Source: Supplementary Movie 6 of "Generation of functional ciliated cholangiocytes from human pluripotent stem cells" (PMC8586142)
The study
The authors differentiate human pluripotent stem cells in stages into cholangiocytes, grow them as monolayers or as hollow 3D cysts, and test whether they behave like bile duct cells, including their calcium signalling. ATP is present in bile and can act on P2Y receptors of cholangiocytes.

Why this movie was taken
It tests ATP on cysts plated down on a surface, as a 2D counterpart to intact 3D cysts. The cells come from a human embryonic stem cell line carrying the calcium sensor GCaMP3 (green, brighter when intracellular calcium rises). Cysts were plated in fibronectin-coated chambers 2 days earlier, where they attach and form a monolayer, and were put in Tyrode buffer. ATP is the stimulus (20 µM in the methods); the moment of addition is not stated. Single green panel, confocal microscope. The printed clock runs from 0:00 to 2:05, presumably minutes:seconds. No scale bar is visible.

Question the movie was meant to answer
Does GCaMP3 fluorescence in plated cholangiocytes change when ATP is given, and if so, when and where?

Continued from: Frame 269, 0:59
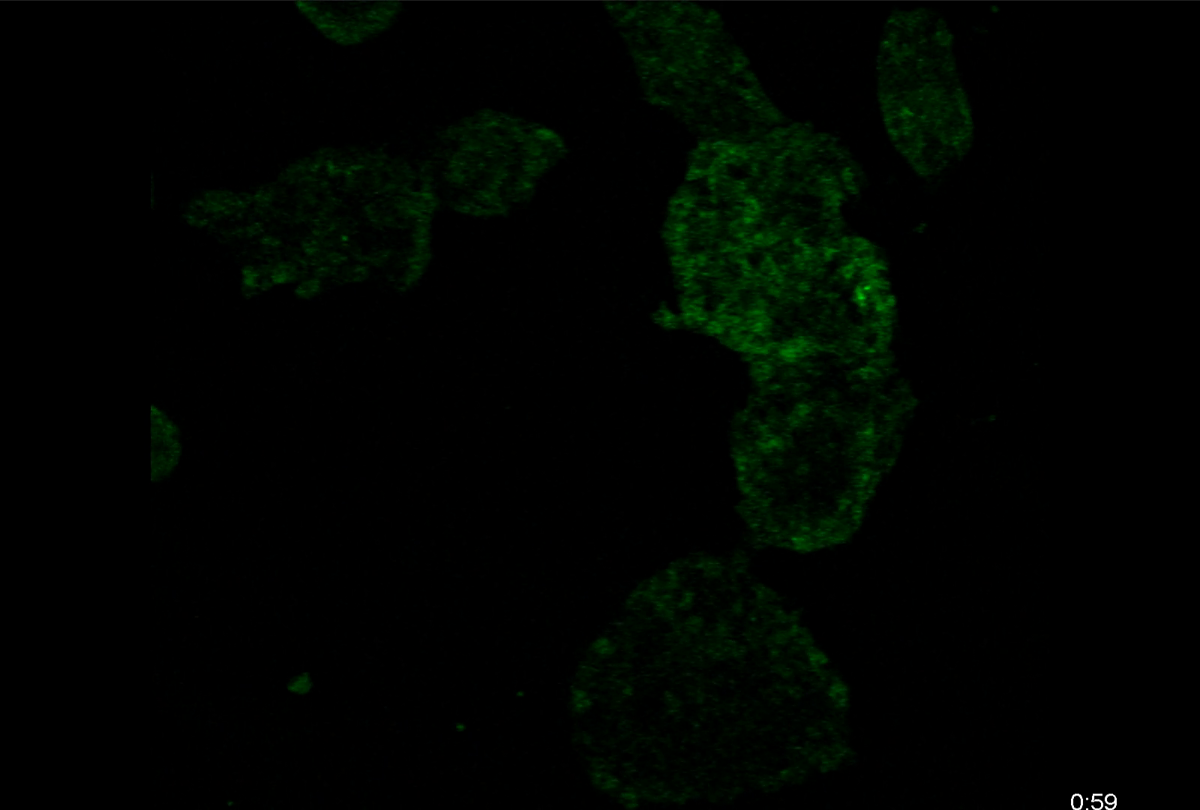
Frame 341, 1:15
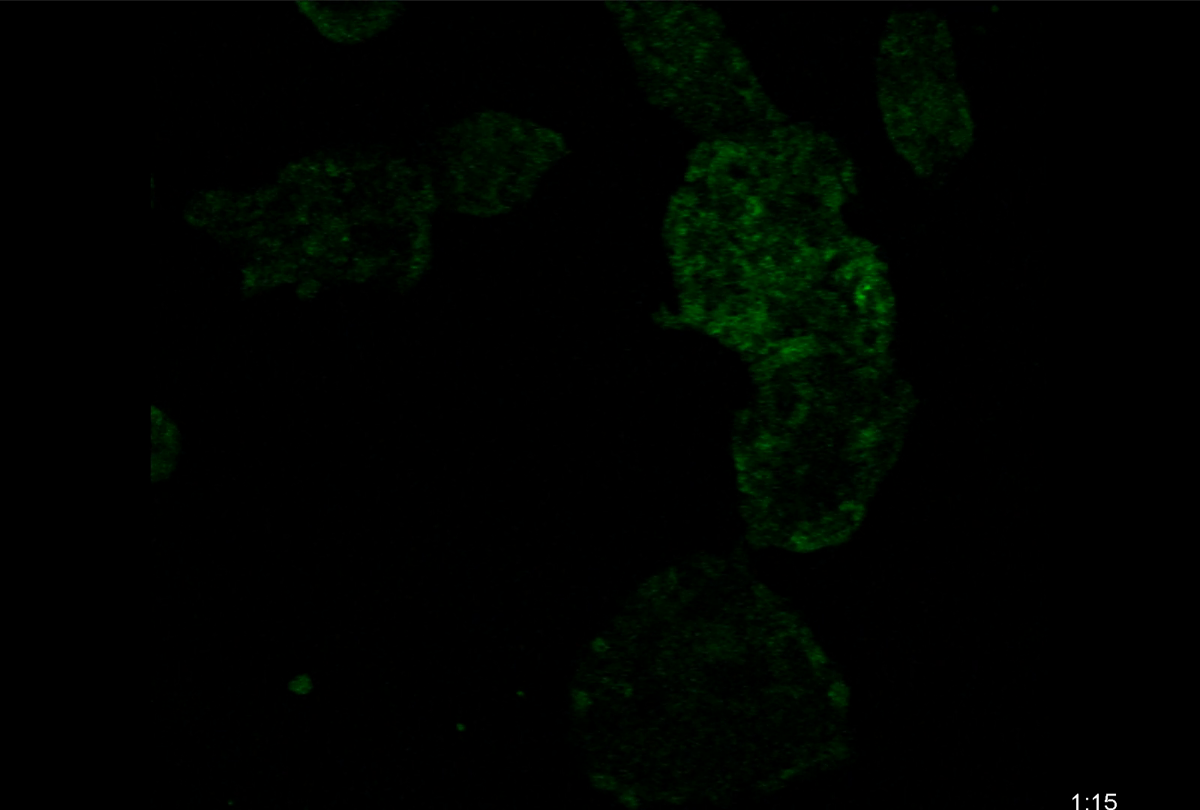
The large cell completes its recovery: its average GCaMP3 signal is back at the resting level by 1:15. The other cholangiocytes keep dimming slowly, the early pair, the single cell and the lowest island cell by about a fifth and the middle of the island by less, and it stays brightest. A shared decline fits pumping that outpaces falling IP3-driven supply, but bleaching becomes harder to exclude.

The focus at the contact above the lowest cell flares again at about 1:06 and the one in the island's upper end at about 1:12. Each returns toward its resting level between flares, so these look like local calcium oscillations confined to small regions rather than residual signal.

In the lowest cell, the rim breaks into separate patches, and a small dark round area with a brighter border appears near its active neighbour by about 1:10, probably a vacuole or other organelle excluding the sensor. Its dark centre persists, in keeping with a nucleus.

The large cell keeps a few marginal spots at fixed positions. They were no brighter than their surroundings before the response, so long-standing trapped sensor does not explain them; lasting local calcium, or sensor or membrane gathered there during the response, could.

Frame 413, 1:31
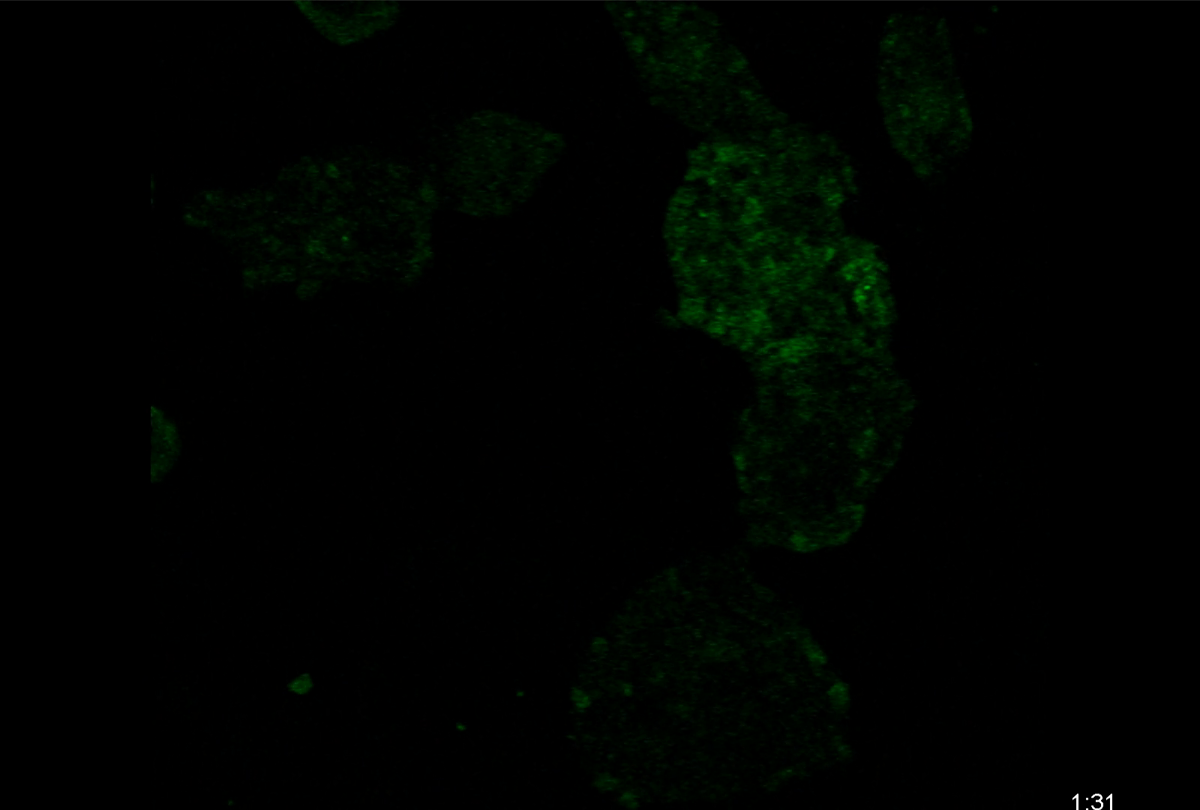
The cholangiocytes are still clearing calcium slowly, more than a minute after the rise. The lowest island cell, both cells of the early pair and the single cell each lose about a fifth to a quarter of their GCaMP3 signal, and the lowest cell is left mainly with a broken rim. The middle of the island dims less, so a step in signal now follows the contact between these neighbours. If that step reflects calcium, each cell is setting its own balance of supply and pumping, with little equalisation through gap junctions; unequal sensor content could also produce it.

The partner cell, the single cell and the large cell have now fallen slightly below their resting brightness. Calcium undershoot could do this, but bleaching is simpler, and it means that cells back at their starting brightness need not have fully recovered.

The focus at the contact flares once more at about 1:22, and the one in the island's upper end near 1:31, still without recruiting the rest of either cell. The bright-bordered round area in the lowest cell fades by about 1:23 without any surrounding calcium rise, which fits a vacuole moving or leaving focus.

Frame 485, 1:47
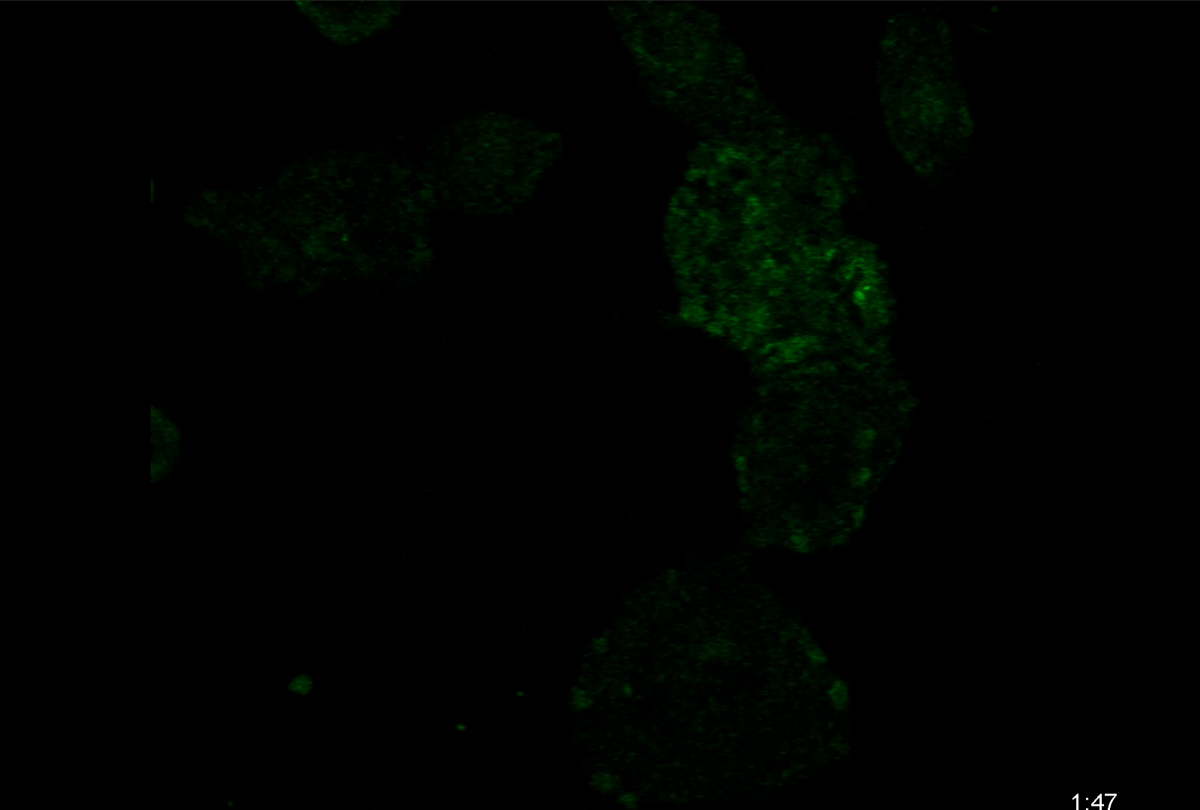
Most cholangiocytes are near the end of a slow recovery, and none repeats a cell-wide calcium rise. The early pair's irregular cell loses GCaMP3 signal gradually, most along its margins, leaving a faint interior patch. The single cell's cytoplasm drops to its resting level, so its central patch, visible before the response, stands out again. That patch did not brighten while the cytoplasm around it roughly tripled, so it is more likely autofluorescent material or unresponsive sensor than thick cytoplasm. It is now about 40% dimmer than at the start. Because calcium hardly affects it, this loss points to bleaching, and part of the late dimming of the cells is probably bleaching too.

The middle of the island dims slightly but remains the brightest. Small dark spots there hold their places for several seconds, probably vacuoles or other organelles excluding the sensor. The lowest cell fades a little further, whereas the large cell barely changes, as expected near baseline.

The focus at the contact above the lowest cell flares again at about 1:37, fades, and is rising once more by 1:47. A small source of calcium, perhaps one ER region with its own IP3 supply, may thus stay excitable after the surrounding cytoplasm has quietened.

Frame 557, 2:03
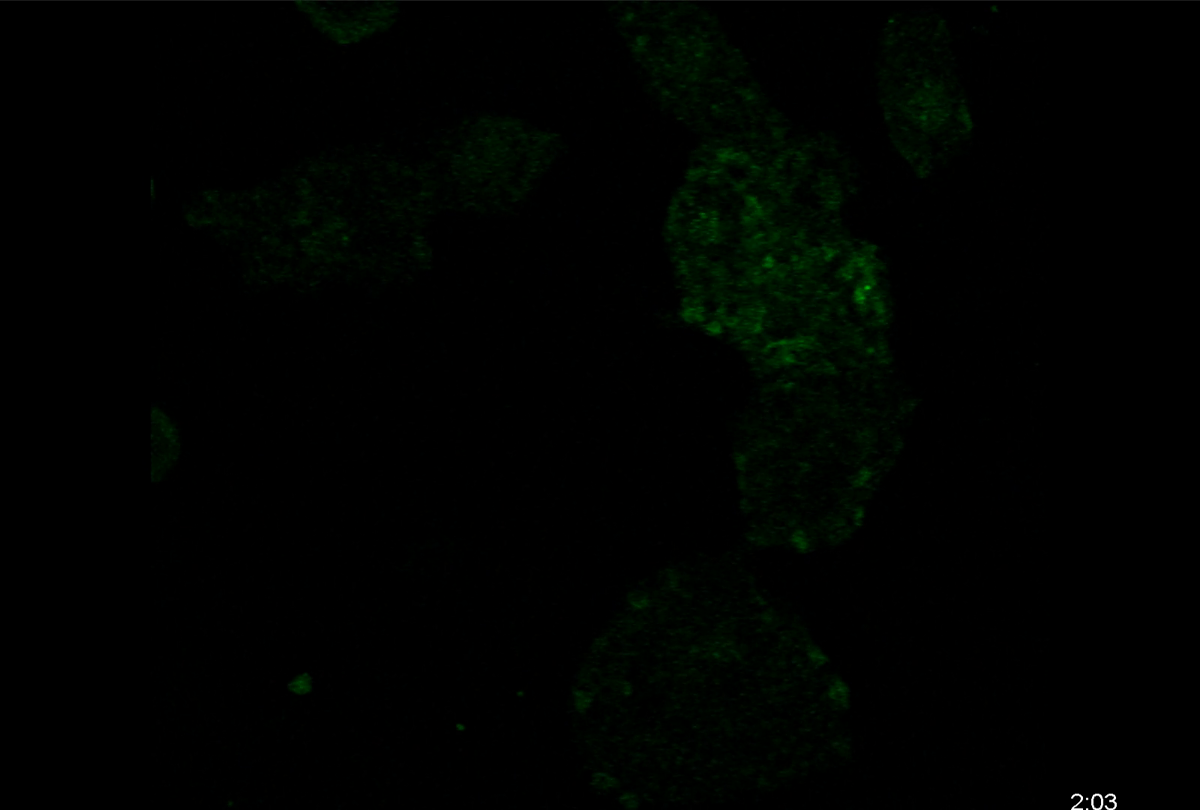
The cholangiocytes are in the last, slow part of their recovery, and none repeats the cell-wide response. The middle of the island dims gradually but remains brightest, still about 1.6 times its resting GCaMP3 signal, so its calcium is probably somewhat raised. The early pair barely changes, consistent with cells near baseline, and bleaching could still contribute to small losses.

Local activity continues. The focus at the contact above the lowest cell flares at about 1:48 and 2:00, now some 12 seconds apart where earlier flares were 15–20, and the upper-end focus flares at about 1:49. In the large cell most rim spots hold their places, but one fades while two others brighten about threefold within seconds, from about 2:00 and 2:02. Both of these were bright during the main response and had since gone dark. Re-ignition at the same sites fits renewed local calcium, since IP3-evoked release sites stay put for minutes in other cells (PMC5702060), although returning membrane or organelles remain possible.

Overall, GCaMP3 shows one staggered rise, peaking between about 0:10 and 0:27 and usually starting at cell margins, then a decay of about 100 seconds with repeated flares confined to small foci. This fits P2Y signalling, but without a marked addition time or a receptor blocker the movie cannot prove it.

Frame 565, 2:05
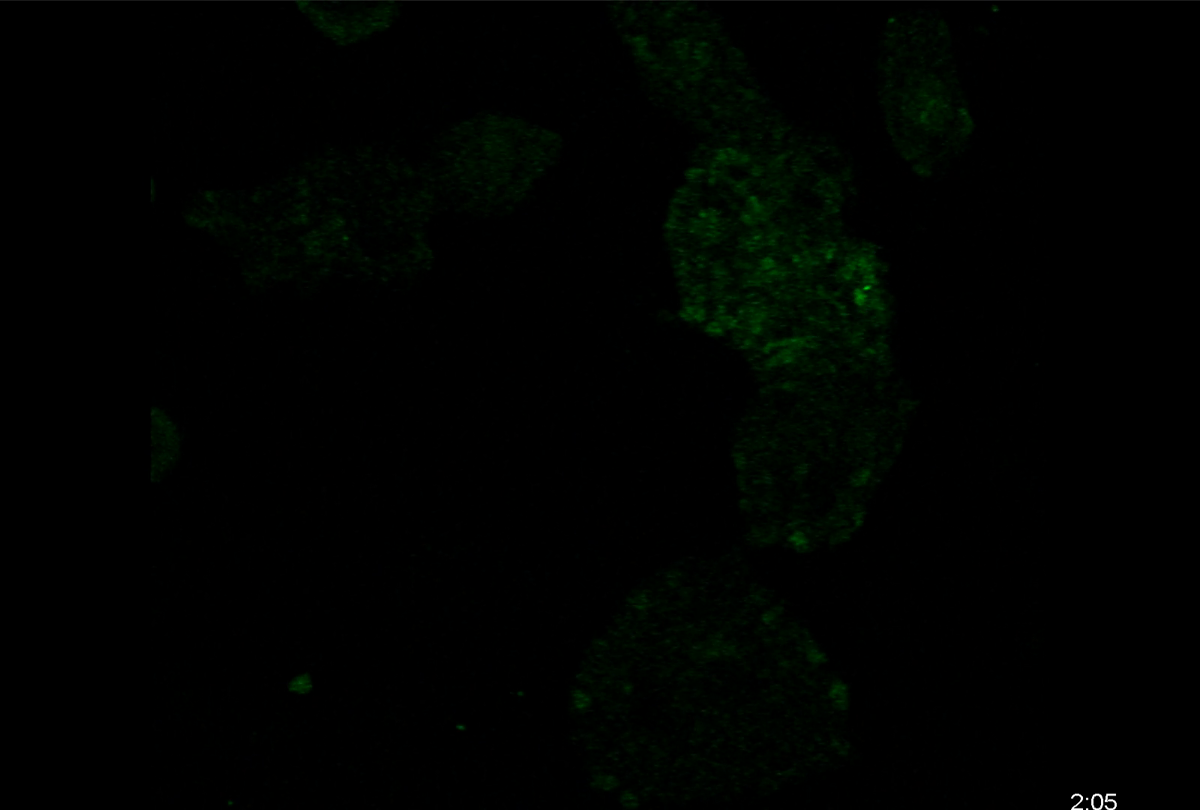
The cholangiocytes show no cell-wide change over these last two seconds: no cell starts a new overall calcium rise, and the middle of the island keeps its higher GCaMP3 signal. Recovery is now too slow to detect over so short a time, so the movie ends before showing whether this region returns fully to rest. The focus at the contact above the lowest cell is fading from its latest flare.

The brightest point near the island's free edge stays in place, and no rise spreads from it. It was already a bright point before the response, so it is most likely trapped sensor or an autofluorescent organelle.

In the large cell, the two rim spots that recently re-lit stay bright to the end, well above the flicker of their neighbours. The change is therefore a lasting local one and not noise, and the neighbouring rim spots keep their brightness, which argues against a general focus shift. A single IP3-receptor puff would be over in a fraction of a second, so sustained local release or entry, or a small membrane protrusion or organelle now in place, are better candidates; the movie cannot separate them.

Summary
Extracellular ATP can activate P2Y receptors on cholangiocytes. Gq-coupled types generate IP3, which releases calcium from the endoplasmic reticulum; pumps then clear it. GCaMP3 reports the resulting cytosolic calcium.

At 0:00 these plated cells were quiet and dim. From about 0:03 to 0:09, calcium rose in the early pair, a separate cell near it and the upper end of the island. Between 0:10 and 0:15 the middle of the island, its lowest cell, the large cell and finally the separate single cell joined in. Most cells brightened first at their margins, then filled inward, peaking two- to fourfold above rest between about 0:10 and 0:27. Calcium then declined slowly. The large cell was back at its resting signal by 1:15 and most others by about 1:20 to 2:00, while the middle of the island was still about 1.6 times its resting level at 2:05. No cell repeated the full response, but two early responders showed a weak second rise at about 0:26–0:35, and small foci flared repeatedly. The staggered start and differing decay suggest that each cell largely sets its own response. Bleaching probably adds to the late dimming: some cells end below their resting signal, and a patch that did not respond to calcium lost about 40%.

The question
Yes, GCaMP3 fluorescence changes, but the movie answers the ATP question only partly. Comparing 0:00 with 0:14 shows the rise clearly, and the frames from 0:03 to 0:27 show its order: early pair, island, large cell, single cell, usually margin first. The frames at 0:44, 1:31 and 2:05 show slow, unequal recovery. A small particle on the bare substrate keeps similar brightness throughout, which argues against a change in detection. In the same study's movie of ATP on intact cysts, two measured cysts rise almost fourfold within a second of each other and recover within about 20 seconds of their peak, so the plated cells respond with a similar size but less together and recover more slowly. The staggered rise fits ATP arriving through the bath, but the addition time is not marked, and there is no buffer-only control or receptor blocker. Flow is a real alternative, because the study's flow movie shows a fourfold rise in these cells. ATP as the cause is therefore likely, not demonstrated.

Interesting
1. Calcium rises first in discrete marginal patches. This could reflect IP3 production near the membrane, calcium entry, or thin edges filling faster; in mouse cholangiocytes the ATP-gated channel P2X4 carries about half of the ATP response (PMC8548913). The pattern is clear; its cause is uncertain. Calcium-free buffer, P2X4 and IP3-receptor blockers and a volume marker would help separate these.

2. The lowest island cell stays dim beneath its active neighbour while its far edge brightens, and the separate single cell responds last. This suggests a bath stimulus with little gap-junction relay. A cell at the field edge beyond the early pair responds late, so a simple front sweeping from that side does not fit. I am moderately confident; ATP released by cells could also delay responses. Reversing the flow direction, adding apyrase to a locally stimulated culture and blocking gap junctions would test this.

3. A small focus at the contact between the middle of the island and the lowest cell flares eight times, at about 0:14, 0:27, 0:48, 1:06, 1:22, 1:37, 1:48 and 2:00. A second focus in the island's upper end flares about every 20 seconds, and two rim spots in the recovered large cell re-light near 2:00. The flares are clear and rise within a few seconds. Local calcium oscillation is the likeliest cause, with moderate confidence; a membrane fold moving through focus could mimic it. A calcium-insensitive membrane marker imaged in focal stacks, with an IP3-receptor blocker, would decide.

